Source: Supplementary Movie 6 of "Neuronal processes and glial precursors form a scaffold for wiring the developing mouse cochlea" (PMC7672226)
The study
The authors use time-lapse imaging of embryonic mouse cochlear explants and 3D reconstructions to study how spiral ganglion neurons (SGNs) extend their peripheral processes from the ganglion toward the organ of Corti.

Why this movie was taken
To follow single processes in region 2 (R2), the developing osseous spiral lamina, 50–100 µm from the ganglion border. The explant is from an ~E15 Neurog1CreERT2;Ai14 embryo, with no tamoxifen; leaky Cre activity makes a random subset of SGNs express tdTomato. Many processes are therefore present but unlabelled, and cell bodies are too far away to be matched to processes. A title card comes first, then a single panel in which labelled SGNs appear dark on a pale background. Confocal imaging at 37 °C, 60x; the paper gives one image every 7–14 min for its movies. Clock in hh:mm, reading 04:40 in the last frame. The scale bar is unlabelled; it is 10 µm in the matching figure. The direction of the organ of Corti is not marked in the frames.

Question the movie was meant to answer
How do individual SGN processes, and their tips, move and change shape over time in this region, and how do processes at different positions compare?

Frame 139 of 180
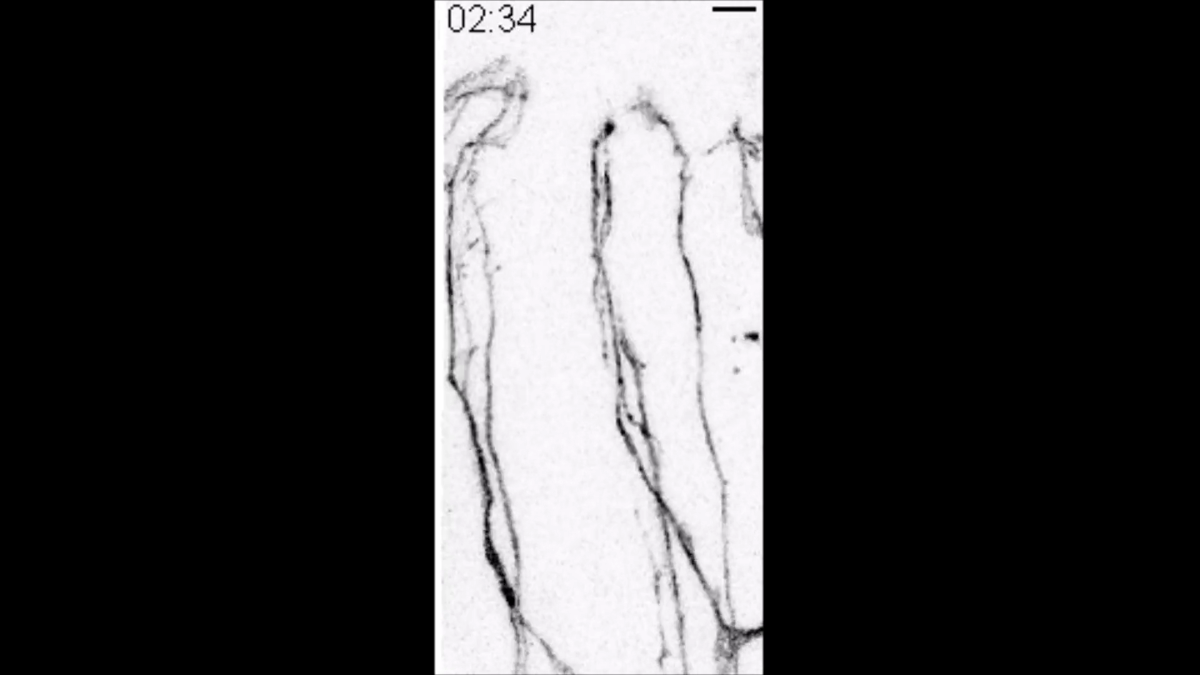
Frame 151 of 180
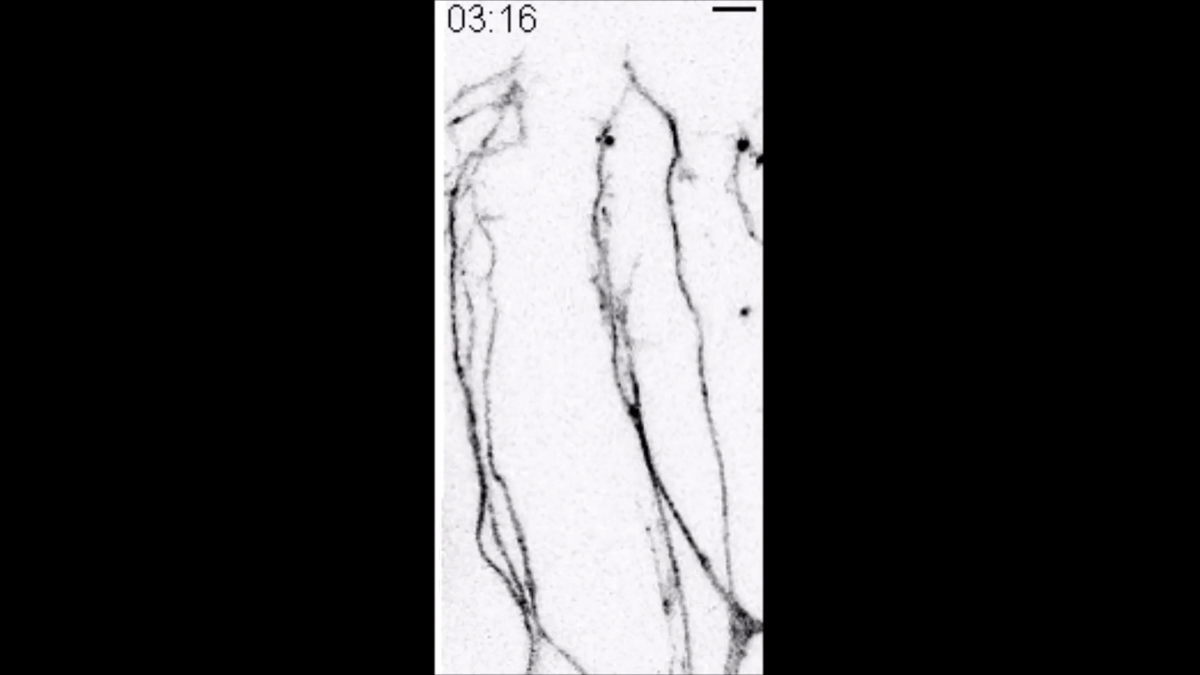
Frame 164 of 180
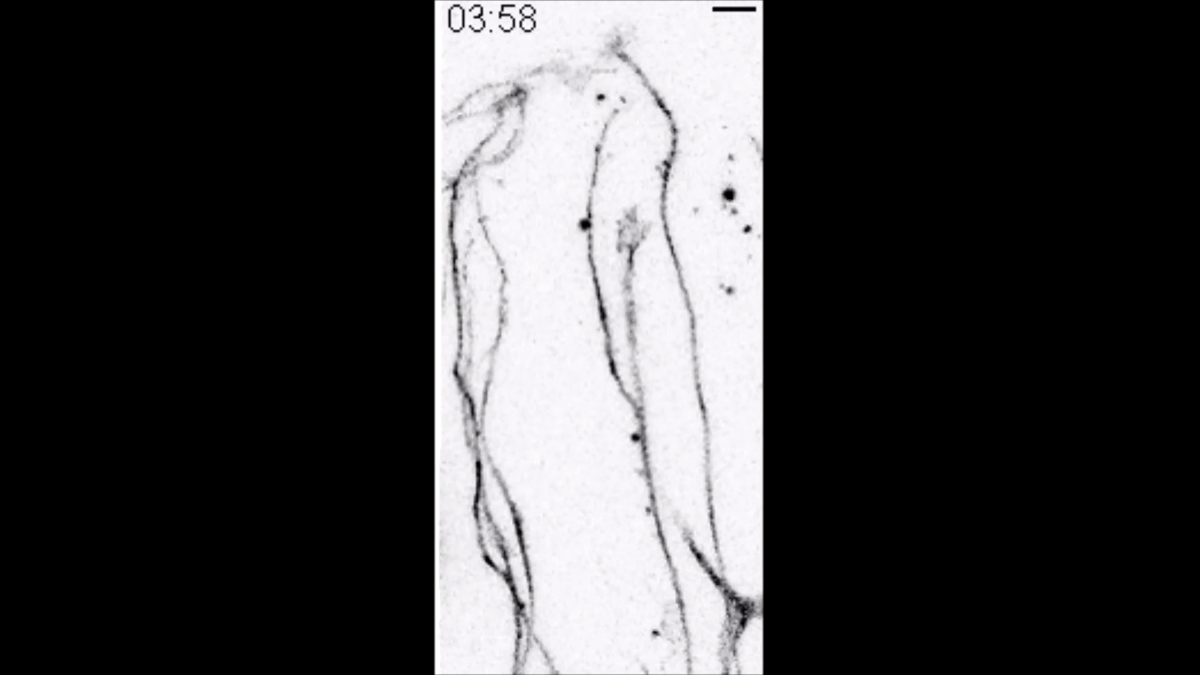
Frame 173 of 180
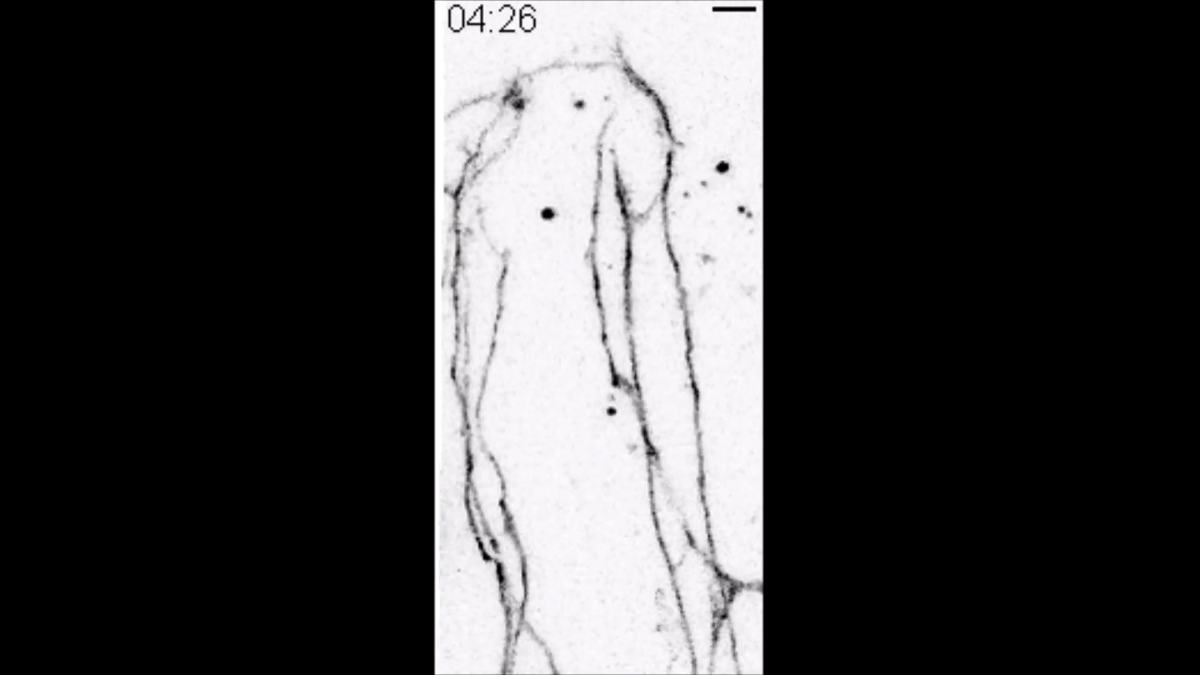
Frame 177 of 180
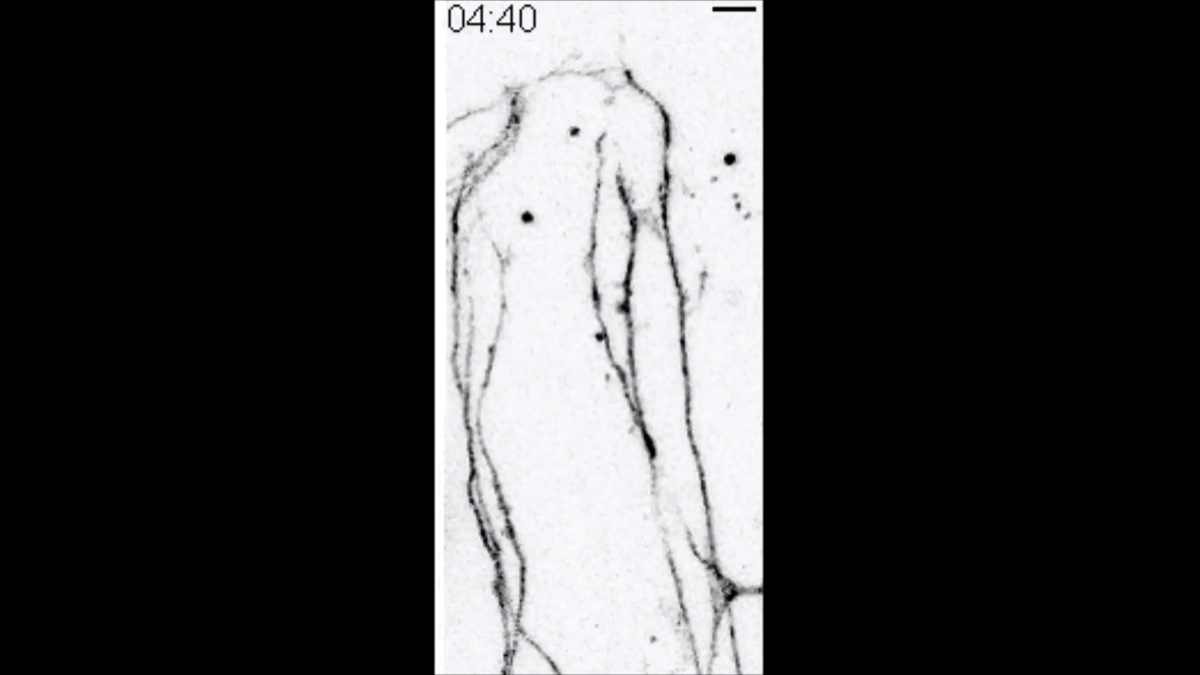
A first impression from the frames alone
A lasting web-like node may feed both the oblique bundle and the lone shaft, so loss of one arm and filling of the other could be linked. Seen: a tdTomato-filled triangular web sits where the oblique bundle and the lone shaft converge in almost every frame, and the notes never explain it. After 03:30 the oblique arm drains to a tapered stump. From about 03:58 to 04:40 the lone shaft from the same node goes from faint to clearly denser. Over 03:16-04:40 the node also shifts toward the tips, very roughly 10 µm, while the distal converging group does not shift the same way, which argues against whole-field drift. Inference: the two 'separate' processes may be sibling branches of one SGN, or tightly joined axons, with cytoplasm and growth resources reallocated from the withdrawing arm to the surviving one. Competition between sibling branches is known in other neurons. The web could instead be a flattened labelled cell, a zippering junction moving forward, or overlap in projection.

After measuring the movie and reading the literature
Nerve-fibre 'shared node' is more likely a crossing
In one movie of the embryonic mouse cochlea, a nerve fibre that seems to sprout from a web-like junction probably runs on past it towards the ganglion, so its brightening after a neighbouring arm withdraws need not be fed by that junction, though depth was not available to prove it.

The decisive tests, depth and cytoplasmic continuity, cannot be run on this projected movie, and everything below concerns one node and one event.

Spiral ganglion neurons send processes through the developing bony shelf toward the organ of Corti. The first reader saw a web where a lone shaft and an oblique arm seem to meet, and proposed sibling branches sharing resources.

Most of what was seen is there. The web is present at 21 of 21 time points. The oblique arm is whole at 03:30 and broken at 03:44. The shaft's signal then rises from 356 to 792, while one adjacent fibre stays flat. The web moves 6.5-9 µm toward the tips, against about 2 µm of field drift.

The wiring is the weak point. Below the web, a line in the shaft's window is separable from another web ridge at 16 of 21 time points, clearly so at 6. Its distance from the web's lower arm closes from about 22 to 8-10 px, then reopens to 27; a fixed branch point would not slide like that. The simplest reading is that the shaft has its own route to the ganglion and crosses or touches the web. I put that at about 75%.

Several measurements go the other way. No separate line is found at 5 of 21 time points. A straight course meets the lower line within 5 px at only 7 of 16, and late in the movie the shaft bends at the web. The gain appears above the web before it appears below: from 03:58 to 04:26 the signal above rises from 476 to 605, while below it goes from 301 to 333, jumping to 630 only at 04:40. That order is what feeding from the node would give. However, the shaft had already brightened before the arm was lost (237 to 397), and the web shows no step drain. Focus and a second joining fibre remain possible causes of the gain. Reallocation between siblings gets about 10%.

The web's identity is untested. Laminar, mobile vertices are described in cultured olfactory axons, and a flattened labelled cell is the main rival.

The paper does not report this: Fig. 4c is cropped above the web, and the text, supplement and the reviewed pages of the peer review file are silent. No such web was seen in five other movies, two of them weak tests. Competition between sibling branches is known elsewhere. The observation is partly confirmed, the interpretation is not supported, and the shared node is more likely overlap or contact in projection.

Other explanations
(1) Sibling branches with reallocation: FOR, loss at 03:44 precedes gain from 03:58, neighbour fibre flat (1 of 1), gain above before gain below; AGAINST, separate sliding line below, no matching step drain of the web, and the shaft had already brightened from 237 to 397 before the loss. About 10%. (2) Tightly joined but separate processes (contact, no shared cytoplasm): fits the late bend at the web; included in the 75%. (3) Focus, for the gain only: not testable without z; about 30% for the gain. (4) A second fibre growing along the shaft, for the gain only: no moving tip noticed; about 20% for the gain. (5) Flattened labelled cell or soma: web-shaped GFP glia sit at fibre junctions in Movies 10 and 11, but this label is tdTomato; the one SGN soma in Movie 5 is saturated (3,504 px at 250 or more) against 0-21 px in the web, though display scaling differs; no nucleus resolved. (6) Zippering vertex: laminar vertices and moving zippers exist in cultured axons; single axons are not resolved here. (7) Drift: rejected as the whole cause, about 2 of 6.5-9 µm.

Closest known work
Nearest opened: PMC5478281 (passages), zippering of cultured olfactory axons. Same: laminar web-like vertices, vertices that move, plain crossings. Different: flat culture, other neuron, no arm lost while another thickens. Left as new: at most one embryonic-explant example of a moving web at SGN fibres, of unknown identity. PMC3911915 (passages): model and review of growth of one branch with withdrawal of a sibling; same as the proposed idea, but sibling identity is not shown here. PMC4566076 (passages): Neurog1CreERT2 tdTomato SGN time-lapse with retraction from outer hair cells; same label and retraction, different region, no node. PMC7418533 (abstract only): SGN branch refinement near hair cells. PMC7672226: the source.

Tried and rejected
Global display change as the cause of the gain (background and 99th percentile stable; adjacent fibre flat). Drift as the whole cause of the node shift. Strict collinearity as proof of crossing: failed, 7 of 16 within 5 px. My earlier claim that the gain below the web is at least as strong as above: true only of the end points (2.1x below, 1.7x above, 03:58-04:40); it is not true before 04:40, so it is no longer used as strong evidence. A mass balance between arm and shaft is not possible with a clipped, projected display.

